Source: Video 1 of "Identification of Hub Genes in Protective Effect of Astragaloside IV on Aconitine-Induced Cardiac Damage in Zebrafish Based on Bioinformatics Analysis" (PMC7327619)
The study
The authors expose zebrafish embryos to aconitine, a compound toxic to the heart, with or without astragaloside IV (AS-IV), a compound from the herb Radix Astragali. They compare heart rate, heart shape and the distance between the two ends of the heart (sinus venosus to bulbus arteriosus), and sequence RNA.

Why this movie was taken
It illustrates how heart rate was measured, by counting beats per minute on live video at room temperature. The fish are transgenic cmlc2:GFP (Tübingen strain), so the heart glows green under a fluorescence microscope. The methods say embryos were left under the microscope light for 4 min, anaesthetised with tricaine and laid on their sides. Several fish share one field (single panel). The red background is not explained. Not stated: treatment group, exact age (the drug experiments were scored at 72 h post-fertilisation), frame interval and scale. No clock or labels are printed, and many of the file's frames are repeats.

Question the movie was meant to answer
How do the hearts of these fish beat, and can the beats of each be counted?

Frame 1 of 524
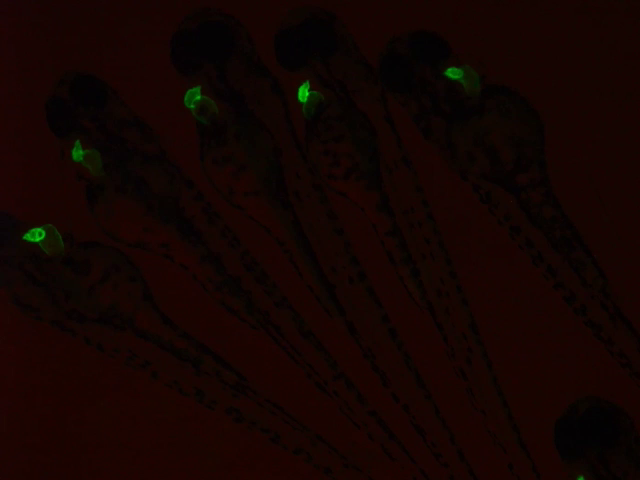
Each of these zebrafish larvae carries a two-chambered heart, visible because the cmlc2 promoter drives GFP in cardiomyocytes; blood and endocardium are unlabelled. Five hearts are in full view, and a sixth just enters at the edge. In each of the five, the atrium is the larger, dimmer sac toward the yolk, where the sinus venosus delivers blood. The ventricle is the smaller, brighter chamber toward the head, tapering toward its outflow into the bulbus arteriosus. The ventricle's brightness probably reflects a thicker, more compact muscle wall, whereas the atrial wall is thin and stretched.

In zebrafish generally, pacemaker cells near the sinus venosus start each beat. Excitation crosses the atrium, pauses at the atrioventricular canal, then triggers the ventricle, so the chambers empty in turn. Aconitine disturbs this by holding sodium channels open; the study asks whether AS-IV protects against it. This movie shows how beats are counted, with treatment unstated.

Here the atria look broad and the ventricles compact, suggesting atrial filling with ventricles partly or fully contracted, although resting chamber size could explain some of this. One ventricle still shows a dark lumen ringed by myocardium. Each heart has its own pacemaker, so the fish need not beat together, and one frame cannot give rate or rhythm.

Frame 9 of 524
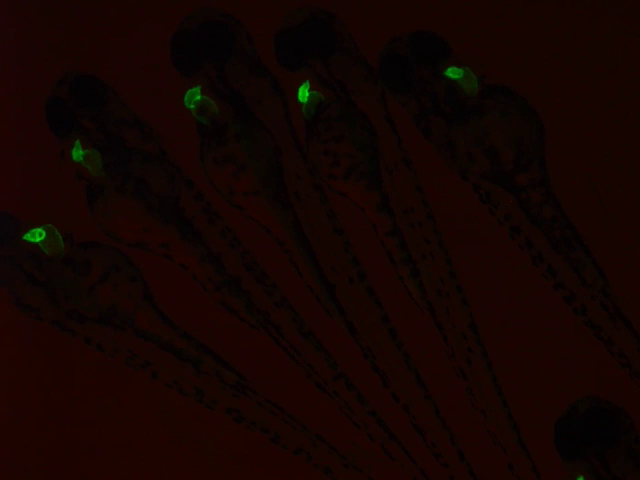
One heart is already moving through its cycle. In the outermost fish on the side opposite the open-lumen heart, the atrium contracts: it becomes narrower and brighter, losing about a tenth of its outline, while its ventricle looks slightly broader. Atrial muscle is probably shortening around less blood and pushing it through the atrioventricular canal into a relaxed ventricle.

The other four hearts look almost unchanged. The two middle atria and that of the open-lumen heart stay broad, and the atrium between the open-lumen heart and the middle pair keeps its outline. Only one new image separates these views, because each image is repeated for about seven frames. This stillness therefore covers one sampling step and says nothing about arrest or a long diastole.

One heart contracting while the others wait is what separate pacemakers would give. Half a cycle in one fish sets no rate.

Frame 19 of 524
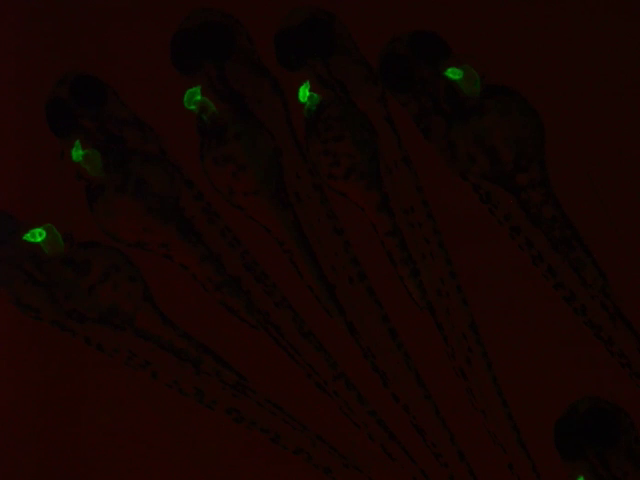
Two of the five hearts now go through atrial systole: in the two neighbouring fish in the middle of the group, the broad, dim atrium shrinks to a small, folded remnant against the ventricle. In at least one of them the collapse is abrupt, and its atrium looks brighter when small, probably because the same GFP-filled cardiomyocytes are packed into a smaller, thicker wall. This supports the earlier reading that these atria had been full.

The muscle is probably responding to a wave of excitation from the sinus venosus, with calcium entry driving shortening that pushes blood through the atrioventricular canal. The first middle ventricle looks broader, consistent with filling, but neither clearly contracts yet, as expected while conduction is delayed at the canal.

The outermost fish on the side opposite the open-lumen heart is in the reverse phase: its atrium, contracted a moment ago, has largely refilled. The atrium beside the middle pair on the other side also widens, and that of the open-lumen heart just begins to narrow. The five hearts are not in phase, and the near coincidence of two is probably chance. Half a beat without a time scale gives no rate.

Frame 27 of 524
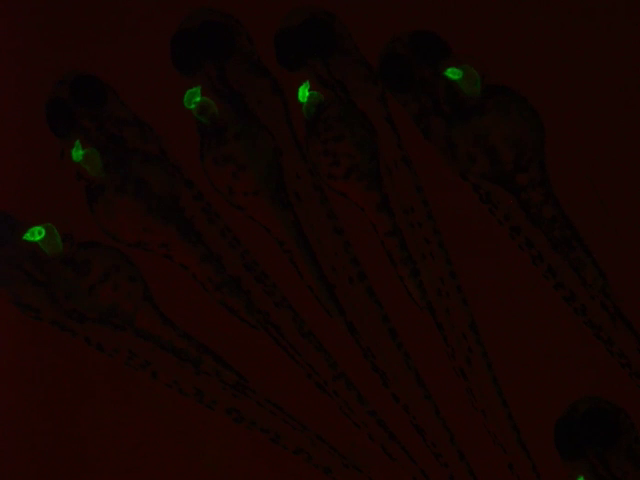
The two middle hearts have moved on to the next phase, with their atria refilling. Each small, folded atrium has largely reopened into a rounded, thin-walled sac; the second is nearly full, the first about halfway. The first middle ventricle is still as broad as it was during the atrial collapse, so it is loaded but not visibly emptied, while the second looks slightly smaller. This supports the earlier reading that atrial contraction had filled at least the first ventricle.

Excitation has probably reached the atrioventricular canal, where conduction is slow, so the relaxing atrium can fill from the sinus venosus before the ventricle clearly shortens. The change appears as one step between repeated images, so the delay itself cannot be measured.

The outermost atrium on the opposite side is now fully rounded and its ventricle is more compact, completing its refilling. In the fish with the open lumen, the atrium recovers from a slight narrowing while its ventricle swings away from the trunk and its lumen widens, as if just filled. This heart is therefore beating too.

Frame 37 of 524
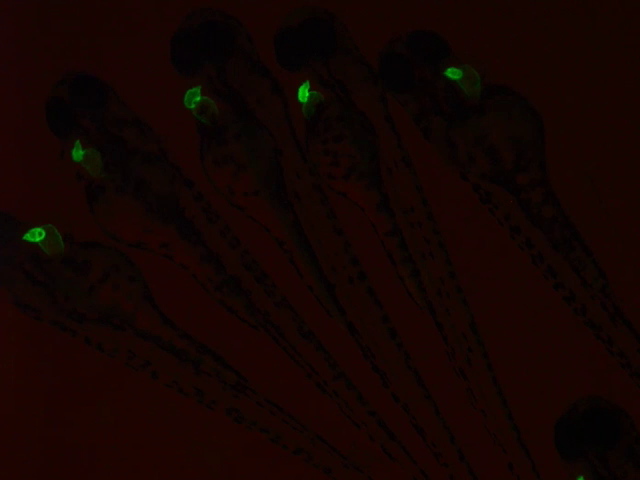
Ventricular emptying becomes visible in the first middle heart: its ventricle narrows from the broad form it held after the atrial collapse, while its atrium continues to refill. The two chambers thus work in turn, with ventricular muscle probably shortening to eject blood toward the bulbus arteriosus as relaxed atrial muscle takes in blood from the sinus venosus. The second middle heart keeps a full atrium and a compact ventricle.

The heart with the open lumen completes a small cycle: its ventricle swings back, its lumen narrows, and its atrium becomes full again. In the fish between it and the middle pair, the atrium starts to narrow, so that heart is entering another contraction while its neighbours fill.

The outermost heart on the opposite side stays at rest, with a fully rounded atrium and a compact ventricle. This covers only one new image, so it cannot yet be called a long pause. A second contraction is needed in each heart to mark a beat interval.

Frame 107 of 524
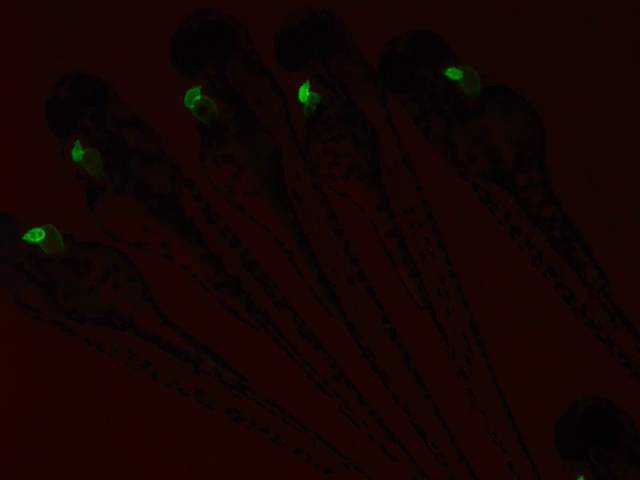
All five hearts beat through this stretch. The second middle heart is in atrial systole again, its rounded, dim atrium now a smaller, brighter sac pressed against the ventricle, probably because the same GFP-filled cardiomyocytes have shortened into a thicker wall. It contracted shallowly near frame 49 and fully near frame 78, so its beats come about 29 frames apart.

The first middle heart beats more slowly. It contracted once, near frame 70, some 54 frames after its previous beat, and its atrium is round now. The two neighbours are out of phase and differ in pace, as expected if separate pacemakers drive them.

The other three hearts contract less strikingly but clearly, each about twice. The open-lumen heart's atrium narrows near frames 56 and 92, its ventricle swinging and broadening each time. The atrium beside it narrows near 41 and 78. The outermost one on the opposite side stays full until about frame 48, then contracts near 56 and 85. Their atria are broad now because all are between contractions. Faster beating could be hidden by the repeated images.

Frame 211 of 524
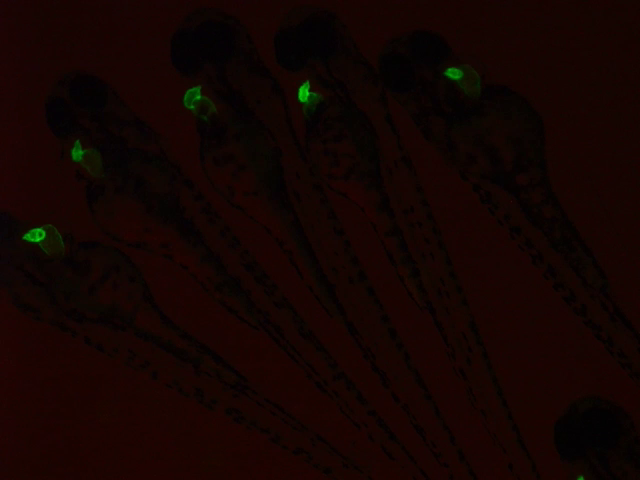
All five hearts keep cycling, with no progressive dilation, no loss of contraction and no change in GFP brightness. The larvae hold their posture, as expected under tricaine, so chamber changes are unlikely to come from body movement.

The first middle heart has completed two atrial contractions, near frames 122 and 167, and is now starting a third: its atrium, full a moment ago, is creasing while its ventricle is slightly wider. Its neighbour contracted near 137, 159 and 189 and is narrowing again, so it fits more beats into the same stretch.

The other three hearts each contract about three times. The open-lumen heart does so near frames 122, 159 and 197, and the heart beside it near 115, 152 and 189, both evenly spaced. The outermost heart on the opposite side contracts near 115 and 145, then waits about 52 frames until 197, with its atrium full and its ventricle compact in between. Both chambers rest during that gap, so a missed or delayed pacemaker beat fits better than block at the atrioventricular canal, although repeated images limit this reading. All three atria are full now.

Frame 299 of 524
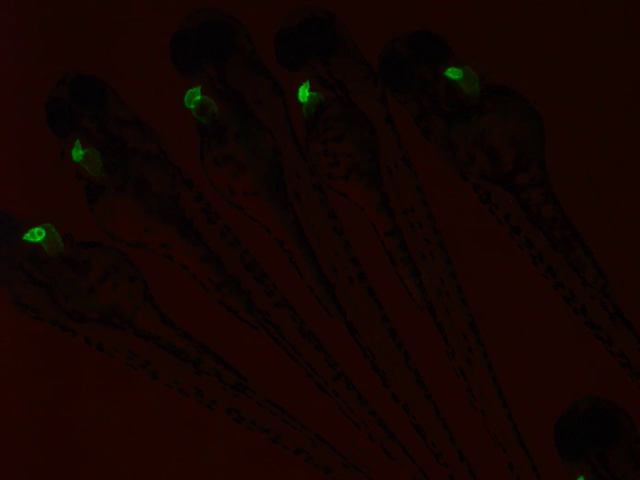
The hearts keep beating at their own paces, with no progressive dilation or loss of contraction. The first middle heart finished the contraction it had begun, contracted again near frame 269, and now has a full, rounded atrium. This again puts about 50 frames between its beats. Its neighbour contracted near 219, 247 and 277, reopening each time, and its atrium is partly narrowed again, so the two differ in phase.

The heart with the open lumen is in atrial systole now. Its atrium has shrunk by about a tenth while its ventricle is slightly broader, as it was near frame 262. After such contractions its lumen is usually widest one image later, when its ventricle also swings away from the trunk. This order fits atrial emptying into the ventricle before ejection.

The heart beside it contracted near 234–241 and 269 and is full. The outermost heart on the opposite side contracted shallowly near 226 and strongly near 255 and 291; its atrium is refilling. Without a known frame interval these spacings give no rate, and no treatment effect can be inferred.

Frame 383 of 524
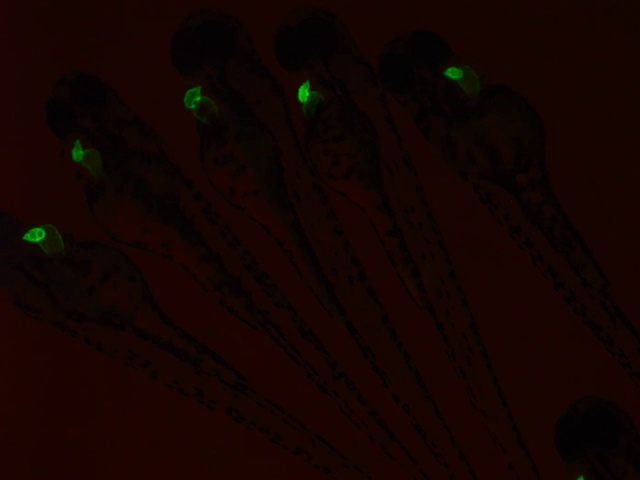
All five hearts continue to cycle, with no progressive dilation or loss of contraction. The first middle heart contracted near frames 321 and 365. Its atrium collapses within one or two images and reopens over three or four, so it spends less time small than rounded; it is most of the way through refilling now. This probably reflects brief atrial shortening followed by longer relaxation and filling from the sinus venosus. Its neighbour contracted near 328 and 358 and is full.

The heart with the open lumen completed the contraction seen before and contracted near 328–336 and 365. Its atrium is full again and its ventricle compact, the reverse of its state at frame 299. In the heart beside it, the atrium is contracted now, its third shortening of this stretch after 307 and 343.

The outermost heart on the opposite side rested with a full atrium and compact ventricle from about 307 to 335, leaving 52 frames between contractions near 291 and 343. It then contracted near 373, only 30 frames later, and is refilling. Its spacing is less even than that of the others.

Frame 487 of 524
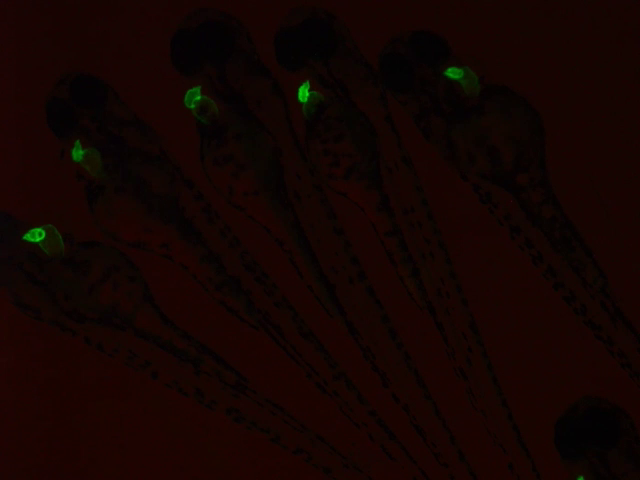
All five hearts beat repeatedly through this stretch, and their cardiomyocyte GFP does not dim. The first middle heart contracted near frames 418 and 463–471, and the second near 388, 418, 448 and 478, almost exactly 30 frames apart. Both atria are rounded now, a shared filling phase that does not imply a shared rhythm because their paces differ.

The heart with the open lumen contracted near 403, 440 and 471. Its atrium is full and its ventricle compact now, so the smaller ring of myocardium fits a ventricle that has just ejected. The heart beside it contracted near 418 and 456–463, and its atrium is beginning to narrow again.

The outermost heart on the opposite side is in atrial systole: its atrium is narrow and bright and its ventricle slightly broader. It contracted near 403 and 433, 30 frames apart, then held a full atrium and compact ventricle from about 448 to 485 before this beat, a gap of about 53 frames. Such gaps recur after runs of closely spaced beats, as if a pacemaker beat were dropped or delayed, although sampling by repeated images could contribute.

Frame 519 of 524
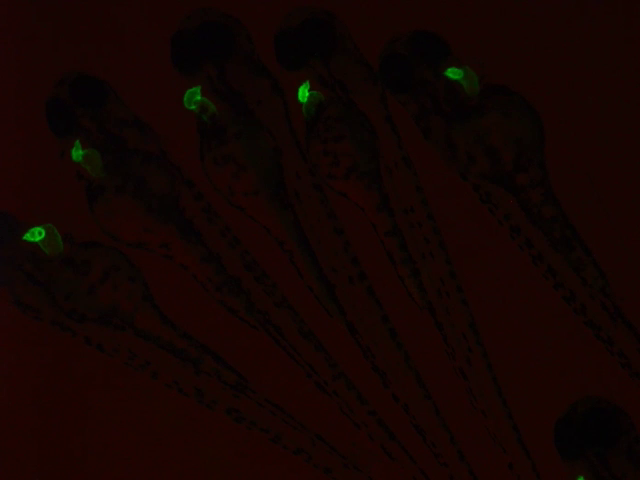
The first middle heart is in atrial systole again. Its atrium stayed rounded, began to narrow near frame 508 and is now a creased sac, while its ventricle is broader, probably receiving that blood through the atrioventricular canal before it ejects. About 45 frames have passed since its previous contraction near 471, close to its usual spacing.

The second middle heart keeps a rounded atrium throughout, although contractions had been coming every 30 frames. A delayed beat is possible, but a brief contraction could have fallen between two images.

The heart with the open lumen completes a cycle: its atrium narrows near 501–508, its lumen widens and its ventricle swings away from the trunk, then its atrium refills. The heart beside it contracts near 493 and is full again. The outermost heart on the opposite side refills by 501 and is contracting now, 30 frames after its last beat.

By the end no heart has dilated or stopped progressively. All five contract countably, but without a known frame interval the counts give no beats per minute, and no difference can be assigned to aconitine or AS-IV.

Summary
Each larva's two-chambered heart fills from the sinus venosus and empties toward the bulbus arteriosus, and cmlc2:GFP marks the cardiomyocytes doing this work. All five hearts in full view beat throughout. The middle pair show it most strikingly: their atria collapse by frame 19 and reopen by frame 27. In the first, the ventricle stays broad at frame 27 and narrows by frame 37. Elsewhere the atrium narrows and brightens more evenly, and in the open-lumen and outermost opposite hearts the ventricle broadens as the atrium shrinks. This alternation fits atrial excitation followed by delayed ventricular excitation, although electrical activity is not imaged.

In the fish with the open lumen, the atrium shrinks by about a tenth each beat and the ventricle swings away from the trunk. In the outermost fish on the opposite side, the atrium loses about a quarter of its outline, as much as in the second middle heart. No heart dilates or stops progressively, and GFP brightness stays constant.

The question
Yes for counts, no for absolute rates. Over the movie the first middle heart contracts 11 times, about every 50 frames. The heart beside the open-lumen fish contracts about 14 times (every 38 frames), the open-lumen heart about 15 (every 35) and the second middle heart about 18, two of them shallow (usually every 29–30). The outermost heart contracts about 15 times, unevenly. The sixth heart is cut off by the field edge.

Each image is held for about 7–8 frames, leaving about 70 distinct images and four to seven per apparent beat. Faster beating could be aliased. In the first middle heart, quick atrial collapse, slower refilling and later ventricular narrowing come in a natural order, which argues against that without excluding it. Without a frame interval no beats per minute follow, and treatment effects cannot be judged.

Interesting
1. The outermost heart on the opposite side has the least even rhythm. Runs of beats about 29–36 frames apart are broken by four gaps of 48–53 frames (8–56, 145–197, 291–343 and 433–486), during which the atrium stays full and the ventricle compact. No single regular rhythm fits it as well as it fits the other hearts. A pacemaker beat that is missed or delayed would rest both chambers, whereas atrioventricular block would leave the atrium beating. Confidence is low to moderate, because sampling is coarse. High-speed imaging with calcium or voltage reporters would test this.

2. Neighbouring hearts beat at different apparent paces, the second middle one nearly twice as often as the first, so their phases drift past each other. This fits independent pacemakers and is well supported as a difference, although aliasing could change which is faster. Time-stamped recordings at controlled temperature and tricaine dose would settle the true rates.

3. Contraction looks different between fish: folding in the middle pair, smooth narrowing in the others. Viewing angle is the likeliest reason, since the outermost atrium shrinks as much as a middle one in outline. Confidence is moderate. Light-sheet volumes through whole cycles would separate contractility from geometry.

